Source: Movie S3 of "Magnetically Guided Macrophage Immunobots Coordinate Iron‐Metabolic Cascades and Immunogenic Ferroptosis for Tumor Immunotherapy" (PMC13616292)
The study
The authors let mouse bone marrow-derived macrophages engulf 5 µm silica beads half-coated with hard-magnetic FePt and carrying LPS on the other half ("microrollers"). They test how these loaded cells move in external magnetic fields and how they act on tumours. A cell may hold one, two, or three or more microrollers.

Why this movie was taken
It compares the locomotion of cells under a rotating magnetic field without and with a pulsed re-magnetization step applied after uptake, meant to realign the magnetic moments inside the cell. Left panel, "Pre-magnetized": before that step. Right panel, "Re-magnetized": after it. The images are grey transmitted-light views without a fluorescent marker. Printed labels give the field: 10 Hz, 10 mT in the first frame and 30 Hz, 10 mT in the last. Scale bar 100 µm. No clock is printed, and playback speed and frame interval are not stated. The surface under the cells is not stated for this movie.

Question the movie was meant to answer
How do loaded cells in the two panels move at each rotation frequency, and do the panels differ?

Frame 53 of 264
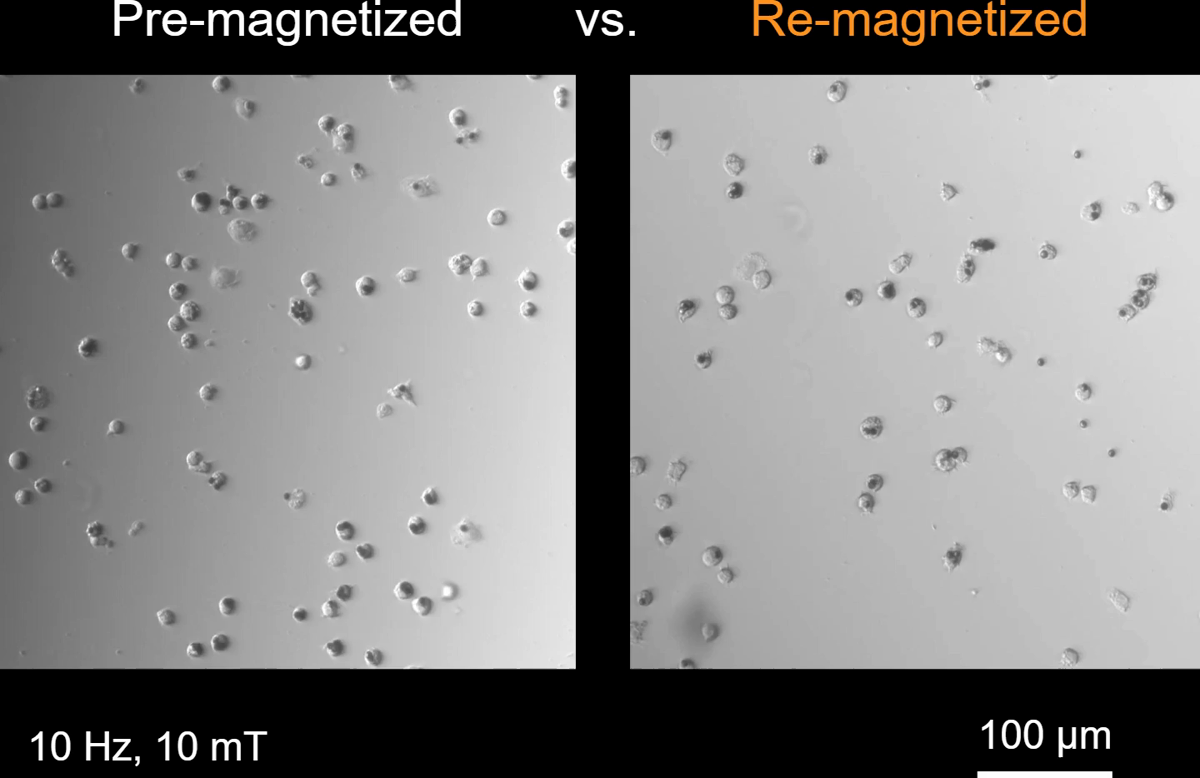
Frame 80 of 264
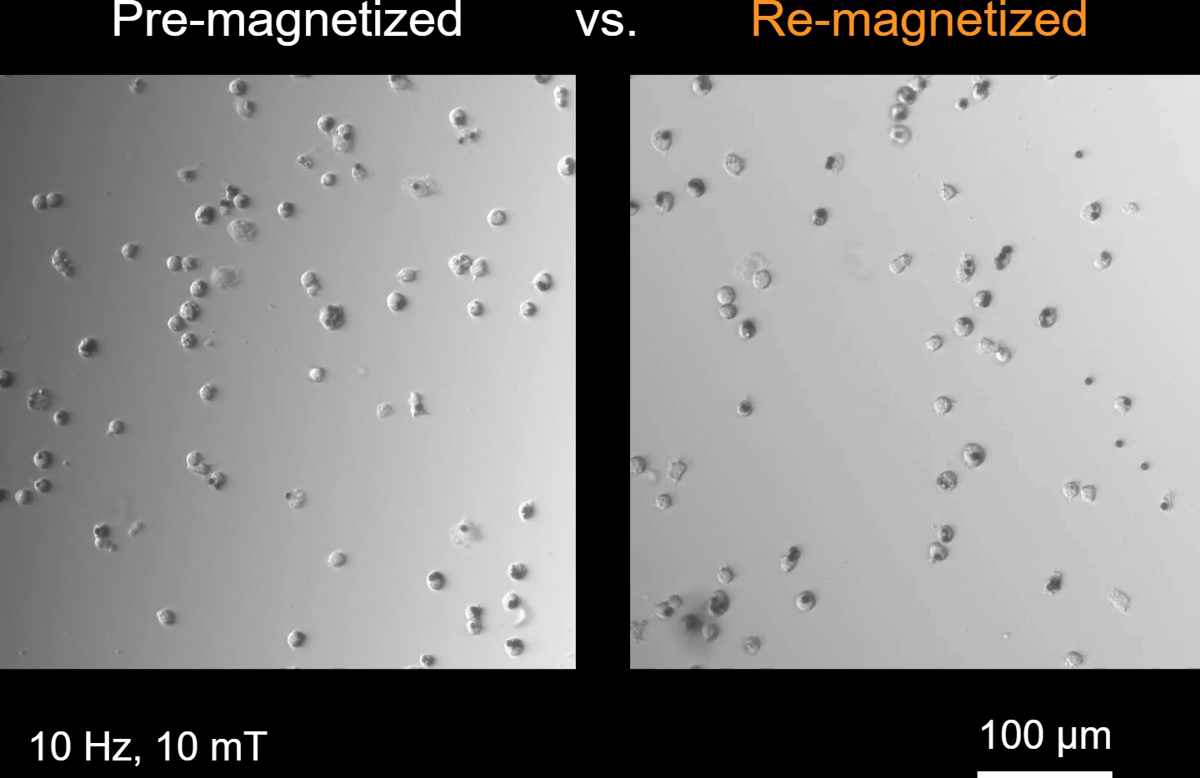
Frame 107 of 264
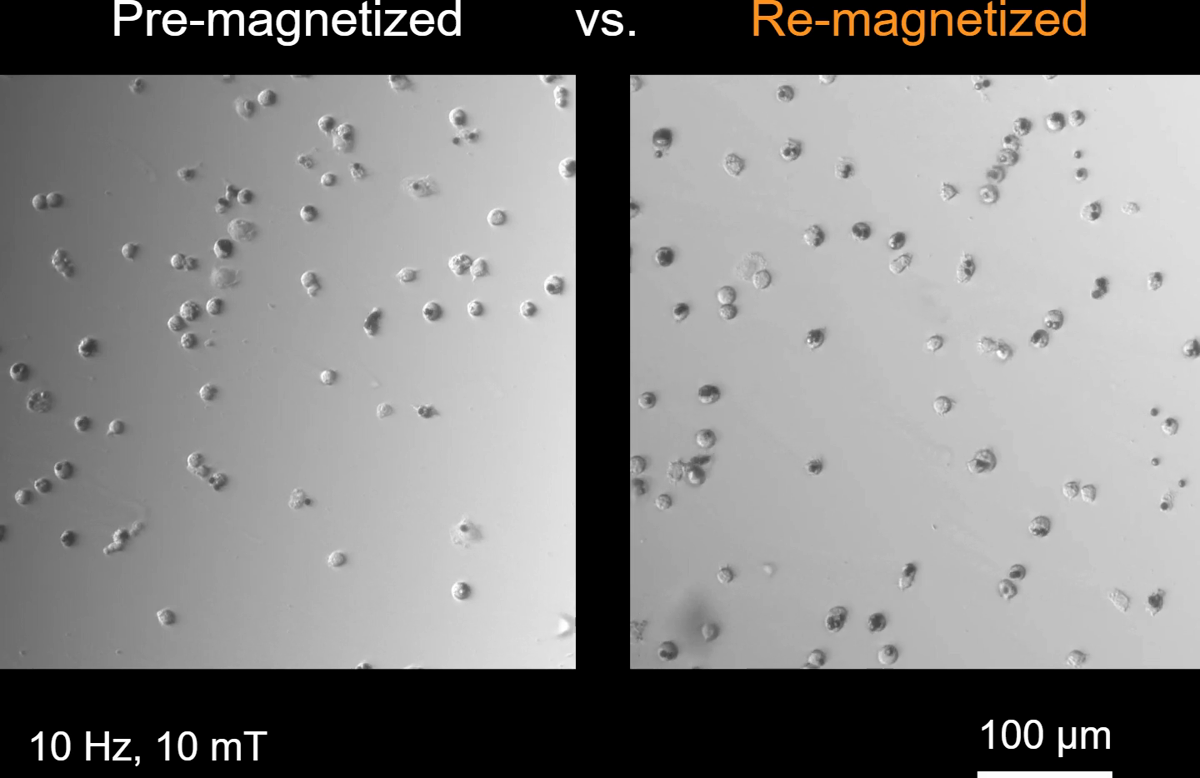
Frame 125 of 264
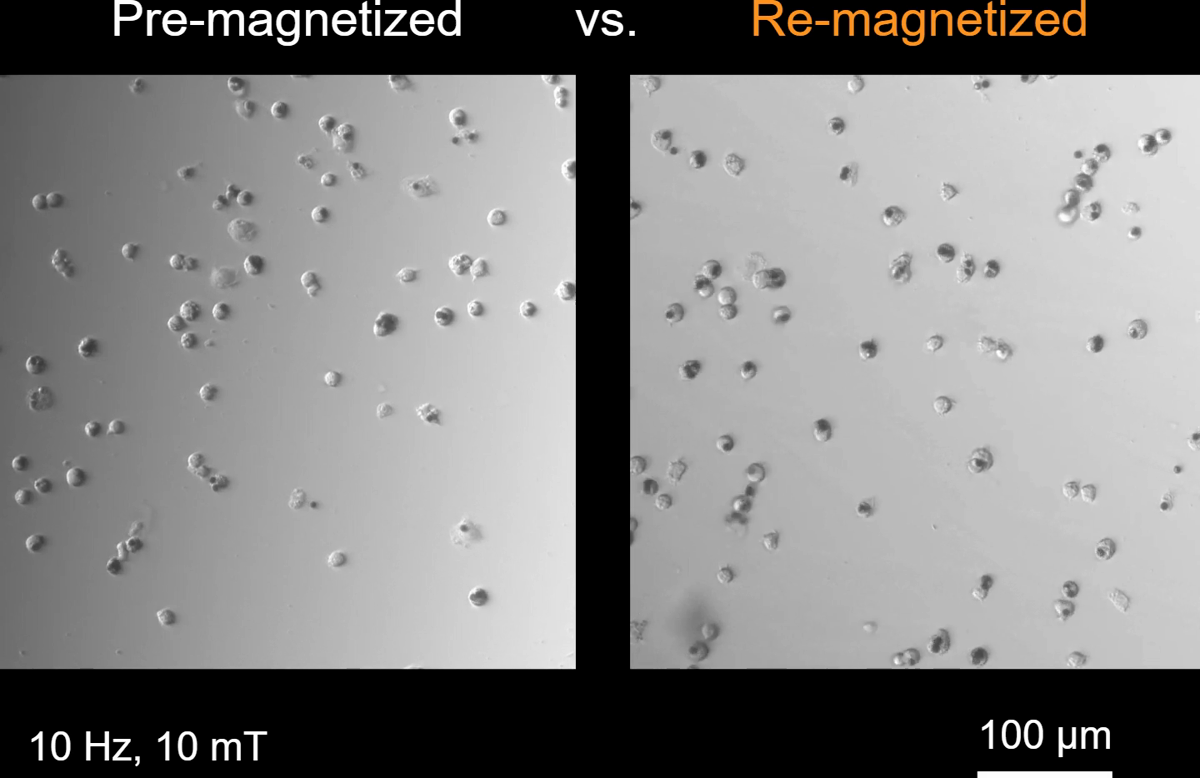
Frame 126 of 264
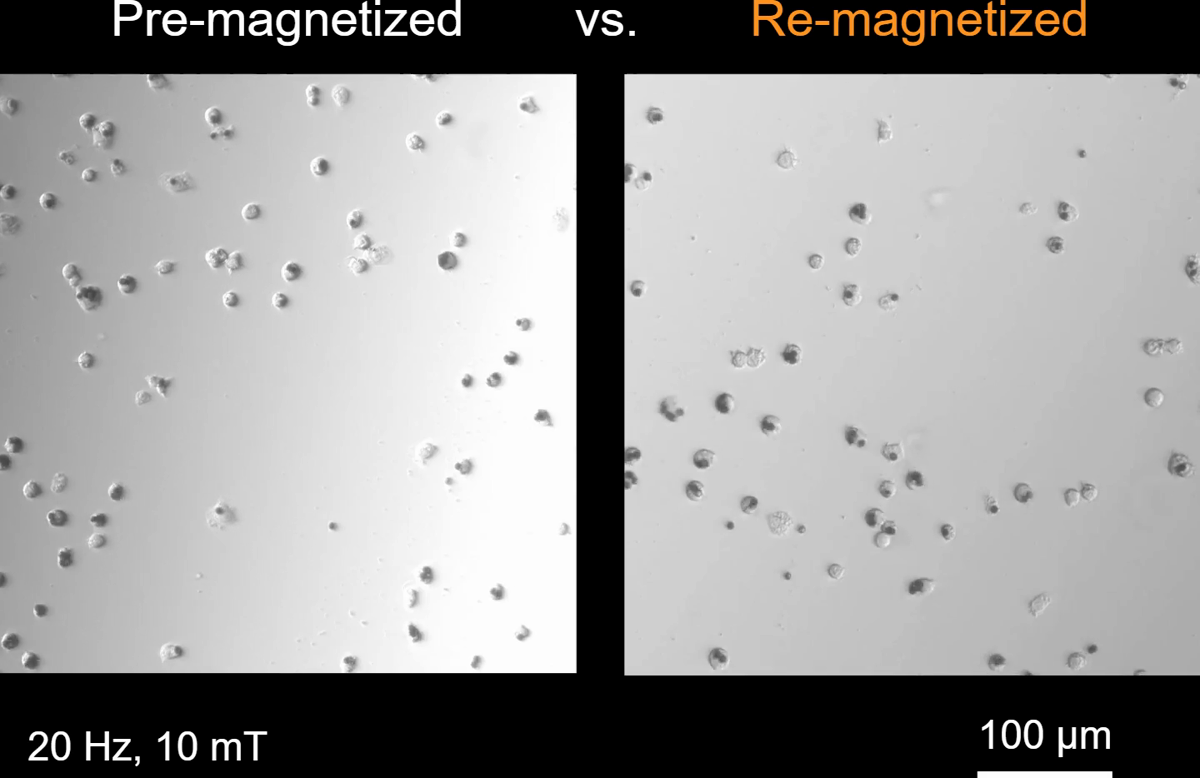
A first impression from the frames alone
A slow pre-magnetized cell becomes several times faster after clearing its neighbours. Seen: a loaded cell creeps past anchored cells at about 1 µm per frame (frames 89-101), then covers roughly 45 µm in the next 12 frames, nearly 4 µm per frame, before reaching another small cluster. Field frequency and strength labels do not change. Its fast phase exceeds the typical re-magnetized speed at 10 Hz. Inference: its net moment was adequate all along and contact or substrate adhesion was limiting. A low pre-magnetized speed is therefore not by itself a measure of poor moment alignment. The notes reported such a speed-up only among re-magnetized cells.

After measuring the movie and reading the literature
One magnetic macrophage crawls, then abruptly rolls faster
One bead-loaded macrophage more than tripled its rolling speed with no printed change in the field, but only after it had already drawn about 8 µm away from its neighbour, so what held it back (a tether, sticky glass or a shift of its beads) is untested.

The cause of this speed-up is untested: the movie has no membrane label, frame interval or readout of magnetic moment, and my measure of cell spin failed its control. What is seen, in one cell, is solid. A pre-magnetized macrophage at 10 Hz enters the left margin, touches and rounds an anchored cell, creeps, then rolls away. Full-rate tracking confirms one cell throughout and a sharp change from 1.13 to 3.97 µm per frame at frame 101. The printed field does not change. Of 13 other movers 8 rose and 5 fell, with a median ratio of 1.14; three rose two- to threefold, so a small shared change is not excluded.

The stated cause does not fit. The cell was fast in contact (about 3.2 µm per frame, frames 86-89), slowed as the bodies parted, and stayed slow until the gap was about 8 µm. I favour an adhesive restraint, to the neighbour or to the glass, at 0.55. A faint strand joins the two cells during the slow phase, but its inner part stays still and outlasts the release, as compression residue would, and the neighbour is not pulled. The tether is a lead at 0.25. Bead reorientation remains open: of three other pre-magnetized speed-ups at 10 Hz, two began beside a flat cell and one touched nothing visible.

That low speed need not mean a poor net moment is reasonable for this one cell, fast before and after its slow episode. It does not explain the panel difference. Pre-magnetized movers more than 30 µm from neighbours have a median of 0.99 µm per frame, little different from crowded ones (0.84-0.97); equally isolated re-magnetized movers reach 2.37. Isolation does not close the gap. Substrate adhesion could still differ between panels, and playback rates are unknown. Nor is the fast phase unusual: other pre-magnetized cells averaged 3.4-4.2. Automated flags found 4 speed-ups beside 38 pre-magnetized movers and 7 beside 69 re-magnetized ones, the latter unchecked by eye, so speed-ups are not special to either panel as far as this shows.

The paper reports class averages and moment alignment; I found no mention of within-track release. Figs S7-S9 were viewed; Fig. 3 was not supplied as an image. The nearest opened work is tether-break microjumps in neutrophils rolling under flow. What remains new is one unreplicated example in a magnetically driven macrophage. Membrane labelling at known frame rate, sparse cells and a non-adhesive surface would separate tether, substrate and bead reorientation.

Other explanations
1. Direct contact or crowding (the reader's version), 0.1: against, this cell was fast in contact and slow after separation, and pre-magnetized 10 Hz speed does not rise with neighbour distance (medians 0.84, 0.94, 0.97, 0.99 µm/frame at 11-15, 15-20, 20-30, >30 µm). For: two other pre-magnetized cells sped up after being beside a flat cell.
2. Beads or cell reorienting, changing effective moment or rolling axis, 0.25: untested; the speed-up of one cell with no visible contact (433,496) fits it as well as substrate adhesion.
3. Playback, field change or flow, 0.08: against, 5 of 13 others slowed and the median is 1.14; for, 8 of 13 rose and the panel-wide frame difference dips then rises.
4. Identity swap, under 0.02: excluded by eye and track.

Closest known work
Nearest opened: PMC4928115 (passages), neutrophils rolling under flow; breaking of load-bearing tethers gives a forward microjump (displacement 1.7 times larger in the first interval than the next, n = 22). Same: a held-back rolling cell suddenly accelerates. Differs: flow-driven, labelled tethers on P-selectin, brief jump; here magnetic rolling, no label, sustained speed. What is left as new is only the setting, one macrophage driven by a rotating field. PMC13616292 (source, opened): moment alignment and payload only. Abstracts only, not opened: PMC8230032 (neutrophil tether review), PMC3656870 (tethers in monocyte arrest), PMC9586970 and PMC8020797 (confinement and surface shape limit microrollers).

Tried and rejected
Tether as proven: strand signal 2.4 (frame 99), 0.9 (103), 0.3 (107), but controls contaminated by other cells (median 0.77, 90th percentile 7.1) and the inner ridge outlasts release. An earlier line test did not exceed the largest control in any frame. Neighbour recoil: none. Spin by image correlation: control failed. Neighbour-distance effect at 10 Hz: none. Three candidate events at 20 Hz not counted: a stuck cell linked to a passer-by (start 87,121), a track first placed on blank background (311,492; both), and one confounded by edge clipping (5,88). First detector missed the target at low contrast and was replaced; a check failed.

